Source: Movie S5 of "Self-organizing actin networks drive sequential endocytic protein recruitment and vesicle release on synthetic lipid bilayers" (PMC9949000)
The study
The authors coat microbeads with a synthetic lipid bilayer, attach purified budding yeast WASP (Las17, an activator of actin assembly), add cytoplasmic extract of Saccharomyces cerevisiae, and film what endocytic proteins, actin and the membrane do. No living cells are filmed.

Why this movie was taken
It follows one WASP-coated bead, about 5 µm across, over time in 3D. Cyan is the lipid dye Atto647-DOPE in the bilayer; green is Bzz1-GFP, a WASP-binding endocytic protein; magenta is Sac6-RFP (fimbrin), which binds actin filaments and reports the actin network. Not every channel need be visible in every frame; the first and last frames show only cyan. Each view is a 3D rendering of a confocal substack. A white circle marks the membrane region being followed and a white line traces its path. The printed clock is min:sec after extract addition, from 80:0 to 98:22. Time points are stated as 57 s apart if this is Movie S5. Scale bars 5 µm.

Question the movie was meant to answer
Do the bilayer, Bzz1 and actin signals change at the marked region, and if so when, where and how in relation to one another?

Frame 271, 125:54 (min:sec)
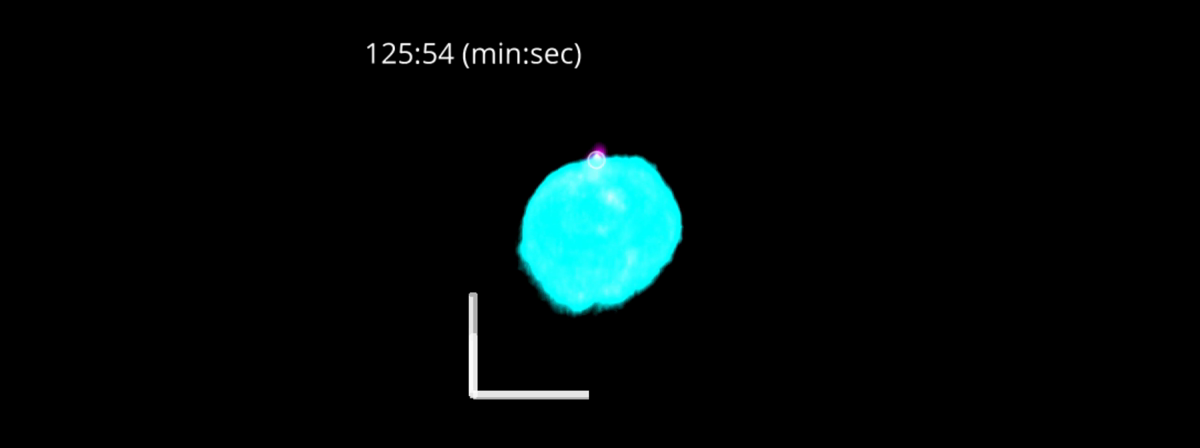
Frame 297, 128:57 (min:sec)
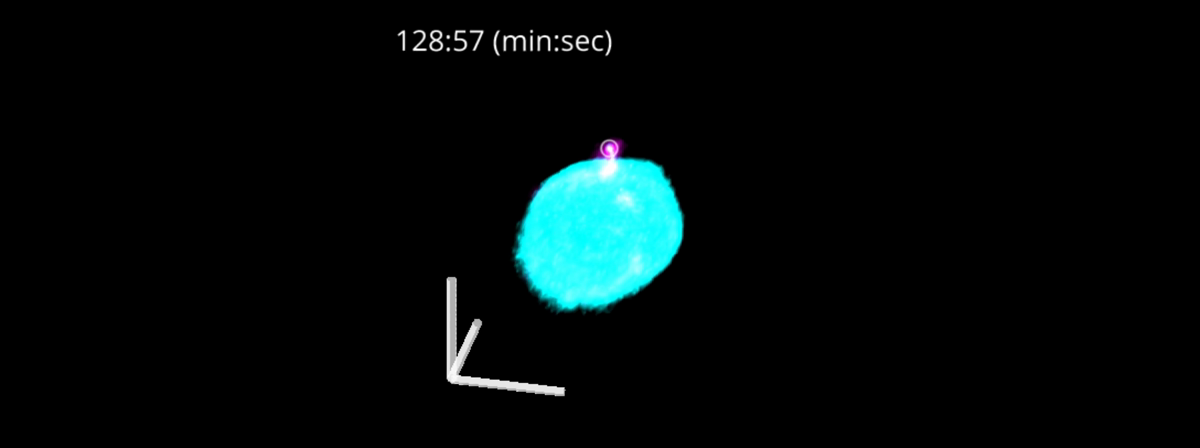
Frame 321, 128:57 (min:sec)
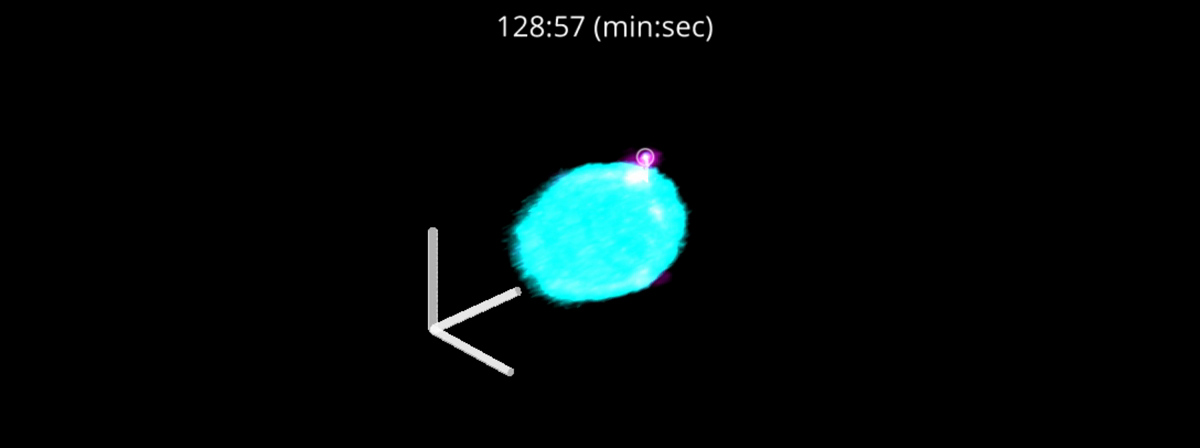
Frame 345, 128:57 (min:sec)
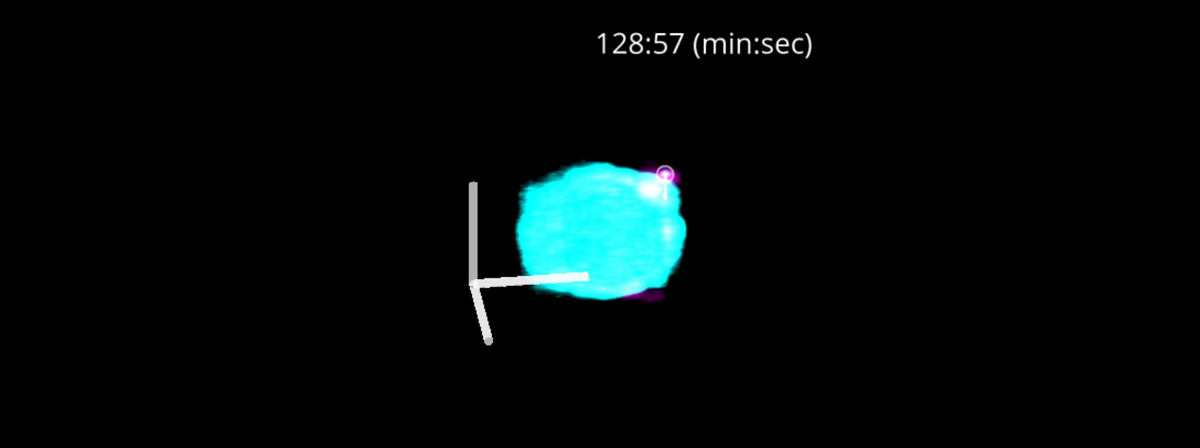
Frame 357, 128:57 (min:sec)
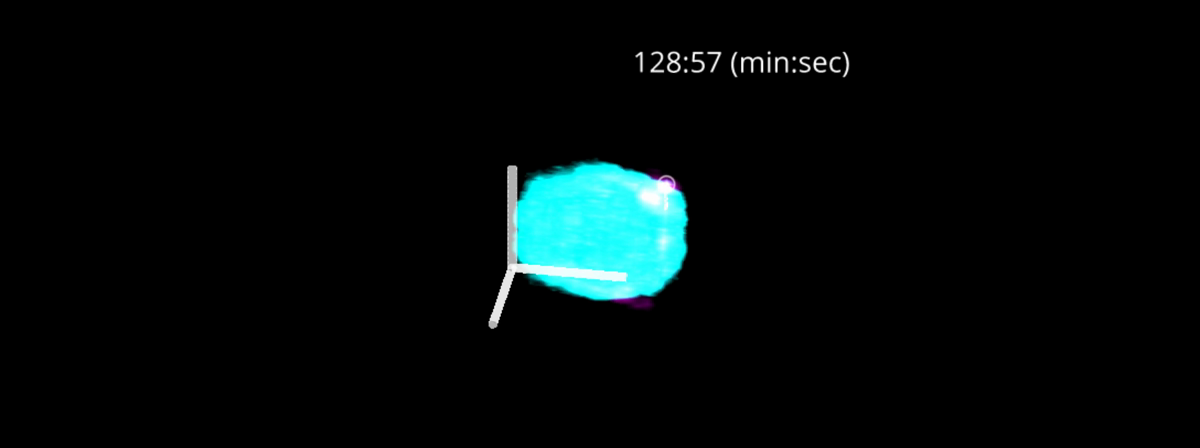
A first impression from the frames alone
A compact, probably lipid-bearing body leaves the bilayer inside the actin network, with a narrowed waist behind it. Seen: a bulge on the coat near 126:25 becomes a rounded body about 0.4 µm across just outside the coat by 128:27. A dimmer waist links it to a dense Sac6–lipid focus at the base, and no tracking line is drawn yet. The rotation at 128:57 keeps a pale core inside the Sac6 from several angles. Known: in yeast, Las17-driven branched actin pulls membrane toward the cytoplasm, which lies outside the bead here. Inference: the bilayer is being tubulated or budded by actin without turgor, cargo or cellular patterning. Sac6 is densest at the base, with a second density around the body. That fits an attached tube, a body just severed, or a fragment lifted by the network. Saturation and blur prevent a choice.

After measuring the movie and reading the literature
Actin patch accompanies lipid bud leaving bead
In one filmed event a small lipid bud rises out of an artificial membrane inside a growing patch of yeast actin, which is what the authors made this movie to show, and a thin lipid link to the bead is still visible at the last time point.

In yeast, branched actin pulls the plasma membrane inward during endocytosis. Here the extract outside a lipid-coated bead plays the part of cytoplasm, so 'inward' means away from the bead. What this film cannot test comes first: there is no actin inhibitor, no bleaching of the tip and no unsaturated lipid channel, so neither cause nor scission is shown.

What is seen is one event on one bead. The 30.6 s clock step identifies Movie S6, Figure S4 upper panel, not Movie S5. Sac6 is already raised at the site before a lipid bump is visible just before 124:22. By 128:27 there is a lipid body about 0.4 µm across with a dimmer waist; by 128:57 it is about 0.25 µm across and about half a micron above the displayed coat, whose shoulders have hardly moved. Sizes are blur-limited. The core is not actin bleed-through: Sac6-only pixels beside it carry almost no green.

One part of the reading fails. From 126:24 to 127:56 Sac6 is brighter around the body than at the base; from 128:27 both are clipped and cannot be ranked.

Is the body attached? In the last frame a narrow lipid link is bright in rows clear of the tracking circle, and the paper's lipid-only panel shows a stalk at 129:13. I put attachment at about 65%. Blur, the circle and deliberate saturation weigh against certainty: a nominal 5 µm bead is displayed about 6.7 µm wide.

In 3 of 3 other lipid time-lapses a lipid body rises or leaves with Sac6, and 2 of 3 later show a gap by eye. These are chosen examples.

The role of actin rests on the authors' tables. Budding falls about fivefold without WASP or with latrunculin A, but the standard deviations are as large as the means. In electron micrographs latrunculin increases deformations within 100 nm of the bead and reduces structures farther away. The first deformation therefore need not be made by actin; extension and release are the better-supported roles. That is why I call the interpretation partly supported.

The event is already in the source: imaged, plotted and named vesicle budding. The only residue is that this example does not show completed release, and since two sister movies do show a gap, it should not be widened. I did not view Figures 1, 2, S1, S3, S5 and S6.

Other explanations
Already severed vesicle, link made by blur and saturation: about 30%. For: 2 of 3 sister events show a gap later; distance to the displayed coat is near the resolution limit; the circle adds signal over part of the link. Against: G 219-232 in rows clear of the circle, and the same link in Figure S4A's lipid-only panel.
First bulge made by curvature-generating proteins such as Bzz1, with actin only extending it: about 40%, compatible with the best reading. For: more near-bead structures with LatA, and Bzz1 recruited regardless of LatA. Against: Sac6 is already raised before the bulge is visible, though the clipped coat could hide an earlier bulge.
Unruptured liposome or debris lifted by the network: about 7%. For: free lipid debris passes (frames 91, 123, 614). Against: the bump grows continuously from the coat.
Sac6 bleed-through or render artefact: <2%.
Bzz1-GFP as the G signal: <3%.
Drift or circle overlay: <2%.

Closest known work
Nearest: PMC9949000 (opened), the source: same bead and event, imaged and plotted as vesicle budding. Nothing new is left beyond the caveat that this example ends linked.
PMC5915599 (passages opened): Arp2/3 actin inside giant vesicles bends membrane inward; full fission there needed myosin II. Differs: minimal proteins, vesicle interior.
PMC5576516 (passages opened): pulled BAR-coated tubes break by friction; actin proposed as puller. Differs: no WASP bead assay.
PMC7041948 (search abstract only): model of actin internalising pits.
PMC10235984 (PNAS version; opening tried, not in the open collection).

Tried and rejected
Computational removal of the white circle failed: the fit ran away and left pixels unchanged; replaced by a circle fitted at fixed radius and masked. One attempt returned nothing. A first crop missed the site. The S5 row maxima in a check include the circle and only some columns; the dip there (G 35-45 at frames 25 and 31) is consistent with a gap but was not used as proof. S7 and S8 gaps were judged by eye only. Lipid amount over time and the Sac6 base-to-body ratio after 128:27 cannot be measured because of clipping. In Movie S5 the lipid in the circle also fades (mean G 127 at frame 25, 26 at frame 41, 2 at frame 47) while Sac6 stays, so a tracked body need not keep displayed lipid.

